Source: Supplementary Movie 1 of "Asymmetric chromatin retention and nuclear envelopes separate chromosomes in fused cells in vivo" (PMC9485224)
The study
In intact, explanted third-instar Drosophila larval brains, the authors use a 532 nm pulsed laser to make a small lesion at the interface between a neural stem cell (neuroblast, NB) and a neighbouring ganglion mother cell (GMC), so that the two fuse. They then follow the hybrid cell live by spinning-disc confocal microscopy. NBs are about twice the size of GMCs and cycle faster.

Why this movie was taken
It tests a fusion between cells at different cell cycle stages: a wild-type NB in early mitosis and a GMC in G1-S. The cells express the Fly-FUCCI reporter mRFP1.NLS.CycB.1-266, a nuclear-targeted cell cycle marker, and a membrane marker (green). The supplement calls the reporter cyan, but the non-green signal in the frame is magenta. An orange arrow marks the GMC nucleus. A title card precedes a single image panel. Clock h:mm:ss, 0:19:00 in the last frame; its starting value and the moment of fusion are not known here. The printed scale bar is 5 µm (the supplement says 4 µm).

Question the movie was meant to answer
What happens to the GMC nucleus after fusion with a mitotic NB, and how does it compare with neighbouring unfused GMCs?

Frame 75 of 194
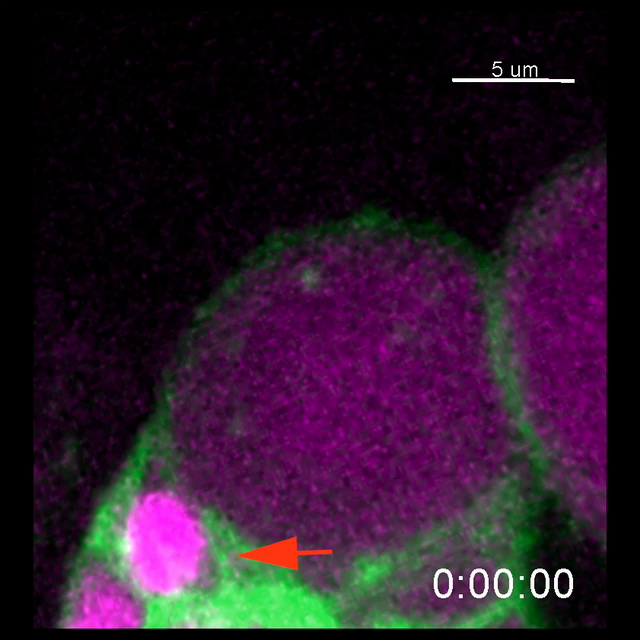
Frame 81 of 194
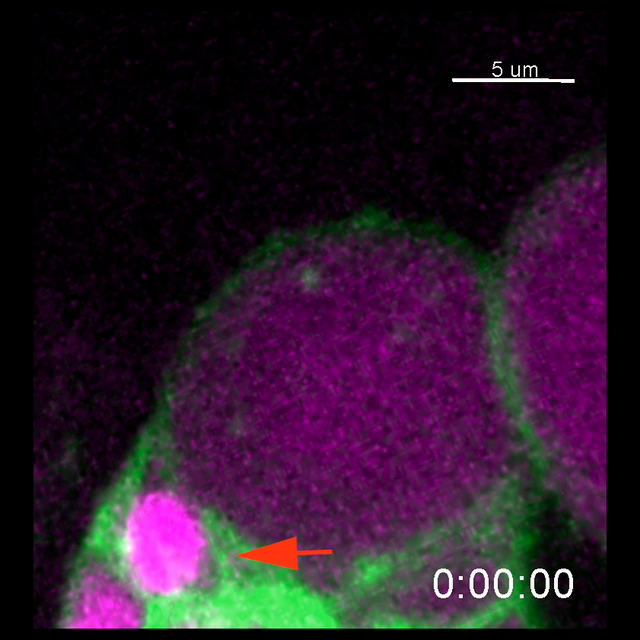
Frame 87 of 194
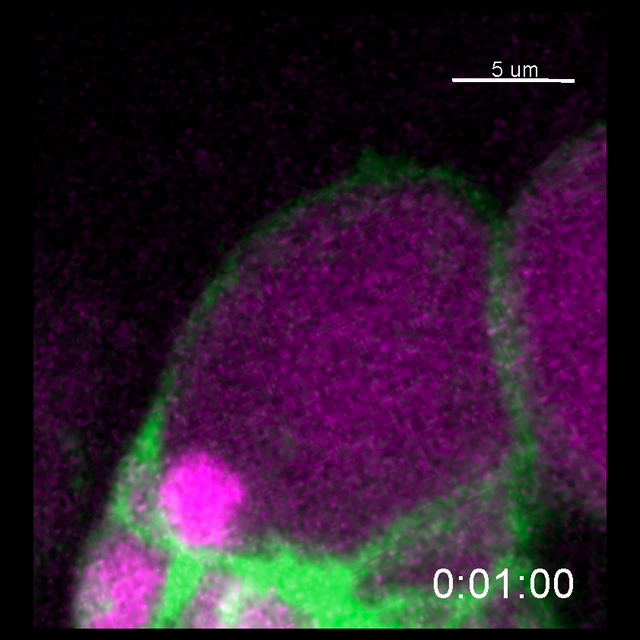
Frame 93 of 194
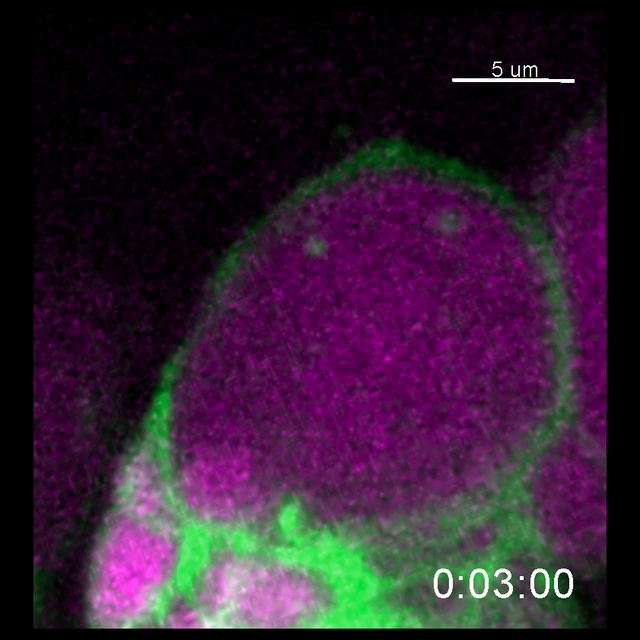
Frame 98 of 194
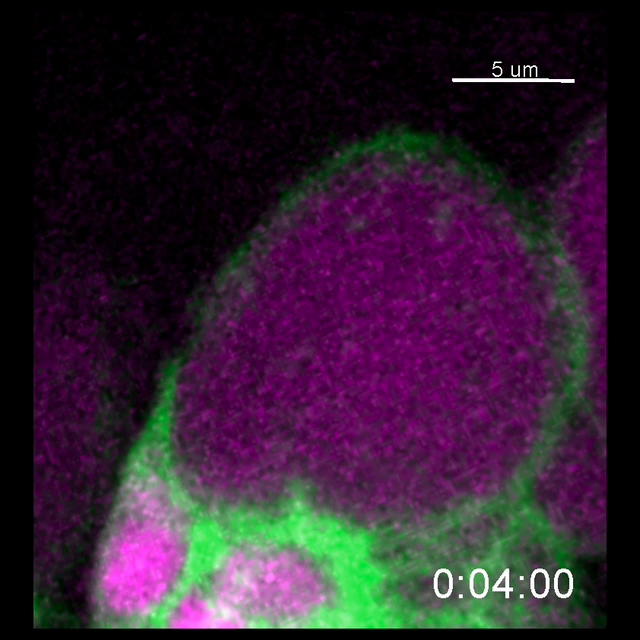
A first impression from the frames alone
The nucleus empties gradually and leaves a rounded ghost, which suggests partial rather than burst opening. A freely diffusing protein should leave a nucleus about 4 µm wide within seconds once large openings exist. Here the edge softens at 0:02 and a round patch of similar size still stands out at 0:03. A barrier or binding site therefore probably slows exit for a minute or more. Stepwise pore disassembly, a persisting lamina or membrane shell (fly neuroblasts keep such remnants in mitosis), or reporter held on chromatin could each do this. The nucleus was also still full at 0:01, when the neuroblast's reporter was already diffuse, so the transplanted nucleus lags its host. Gradual exit from the focal plane could look the same.

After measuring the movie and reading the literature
A captured nucleus fades over minutes after fusion
In one fly neural stem cell fused while dividing with a smaller non-dividing cell, the captured nucleus lost its fluorescent marker over two to three minutes while keeping its width, which fits a slow leak, though a shift of focus is not fully excluded.

The deciding tests, fast z-stacks, inert probes and a pore marker, cannot be run on this file, so the mechanism stays open. What follows is one nucleus in one movie.

A fly neural stem cell already in mitosis was fused by laser with a small neighbour in G1-S. The neighbour's bright nucleus is surrounded by membrane at 0:00 and lies in the stem cell's cytoplasm at 0:01. It then fades over two to three minutes.

The fade and rounded ghost are real. Above its surroundings the nucleus reads 141 grey levels at 0:02, 60 at 0:03 and a borderline 16 at 0:04; random places in the cell score about 5. Its half-width changes by only 0 to -13% between 0:02 and 0:03. Two pieces of the first reader's evidence fail. The crisp, 'full' nucleus at 0:01 is display-clipped: the 0:02 profile, scaled and clipped, largely recreates it. And the nucleus is about 3.3 µm wide, not 4.

Focus drift is the main worry, and the evidence is mixed. Another nucleus comes into view as this one fades. Simulation rules out drift if the optical section is thin, since the nucleus would shrink visibly, but a thick section could fade it with only 2-7% shrinkage. Against drift, both unfused neighbours measured keep their brightness, and the hybrid's cytoplasm brightens by about the amount released reporter would add. I put real loss at about 80%.

A freely open nucleus this small should empty in about a tenth of a second (inference). If the loss is real, something holds the protein back. Opening of pores in a standing envelope is economical: normal neuroblasts lose pores and the diffusion barrier while membrane and lamina persist, and in the one lamin movie the captured nucleus's lamina outlasts the host's by roughly three minutes. But stopped import with slow leak through intact pores, or binding, would look the same. The host-guest lag is largely built in, since the host was already dividing.

The authors already picture the fade. Supplementary Fig. 2g shows this cell minute by minute and its drawing pales the nucleus stepwise; they read it as the small cell entering mitosis. The supplements disagree on which reporter is shown, CycB or E2f1, which should be settled before any kinetic claim. What remains is a rough fade time for one foreign nucleus, a modest new case of a known kind of opening.

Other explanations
1. Nucleus leaving focus (about 20%, raised after; may also contribute). For: the section shifts (third nucleus 110 to 243). For the same fade, simulated half-width shrinks 10-43% with axial sigma 0.4 µm, 7-19% with 0.9 µm, but only 2-7% with 1.5-2.2 µm; observed 0-13%. So thin-section drift is unlikely and thick-section drift stays open. Against: 2 of 2 measured neighbours stay bright, cytosol rises, and nothing at the site returns in focus later.
2. Import stops and protein leaks through largely intact pores (about 20%, inside the 50% barrier reading). A roughly 50-60 kDa reporter (size from general knowledge) is near the passive limit; size-dependent passive passage is known (abstract PMC9437005).
3. Reporter bound to chromatin or another site after full opening (about 15%). The patch is a filled disc of near-constant size, not chromosome-shaped, mildly against. Untested.
4. Local degradation (about 5%). Cytosol did not dim. Reporter identity is inconsistent: the movie description says mRFP1.NLS.CycB.1-266, the Supp. Fig. 2g legend GFP.E2f1.1-230 with mCherry::CAAX. Strong G1-S signal and persistence in mitosis fit E2f1 better (inference).
5. Photobleaching or laser damage (about 5%). 2 of 2 neighbours do not bleach; a laser-made leak has no control.
6. Abrupt rupture (about 5%). Intermediate levels at both 0:02 and 0:03 argue against, unless the hole was tiny or resealed.
7. Expulsion into the nucleus that brightens beside it (<2%). Both are visible at once at 0:01-0:03, separated by membrane.

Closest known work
Nearest: PMC8491657 (opened, passages). Normal fly neuroblasts: NLS::5GFP leaves and RpS13::GFP enters at prometaphase, Nup58 and Nup107 leave, membrane and lamina persist. Same: barrier loss within a standing envelope in the same stem cells. Differs: the cell's own nucleus, not a fused G1-S nucleus. What is left as new is only the approximate minute-scale fade of one foreign G1-S nucleus in a mitotic neuroblast, which the source paper pictures but, in what I read, does not measure.
PMC9485224 (source, opened): shows the fade and the persisting GMC lamina.
PMC10216430 (opened, passages): Dictyostelium; NLS-TdTomato permeabilization starts in prophase, with gradual Nup62 loss in step. Same kind of opening; other organism, no fusion.
PMC10355831 (abstract only): stepwise pore disassembly in C. elegans.
PMC7028370 (abstract only): actin-driven envelope rupture in starfish oocytes, the contrasting mode.
One search on mitotic-interphase fusion found no closer paper.

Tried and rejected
Edge softening: rejected, largely clipping at 0:01. 'Still full at 0:01': not measurable. Edge fit at 0:01: amplitude ran 156-506 with sector. Constant radius as proof against focus drift: my first simulation favoured it, the wider one shows thick sectioning could mimic it, so the claim is narrowed. Patch at 0:04: borderline. Cytosol rise as proof of release: agrees with mass balance but not specific. Movies 3 and 5 as replicates: no content reporter. Fly-FUCCI paper: not found in two searches.

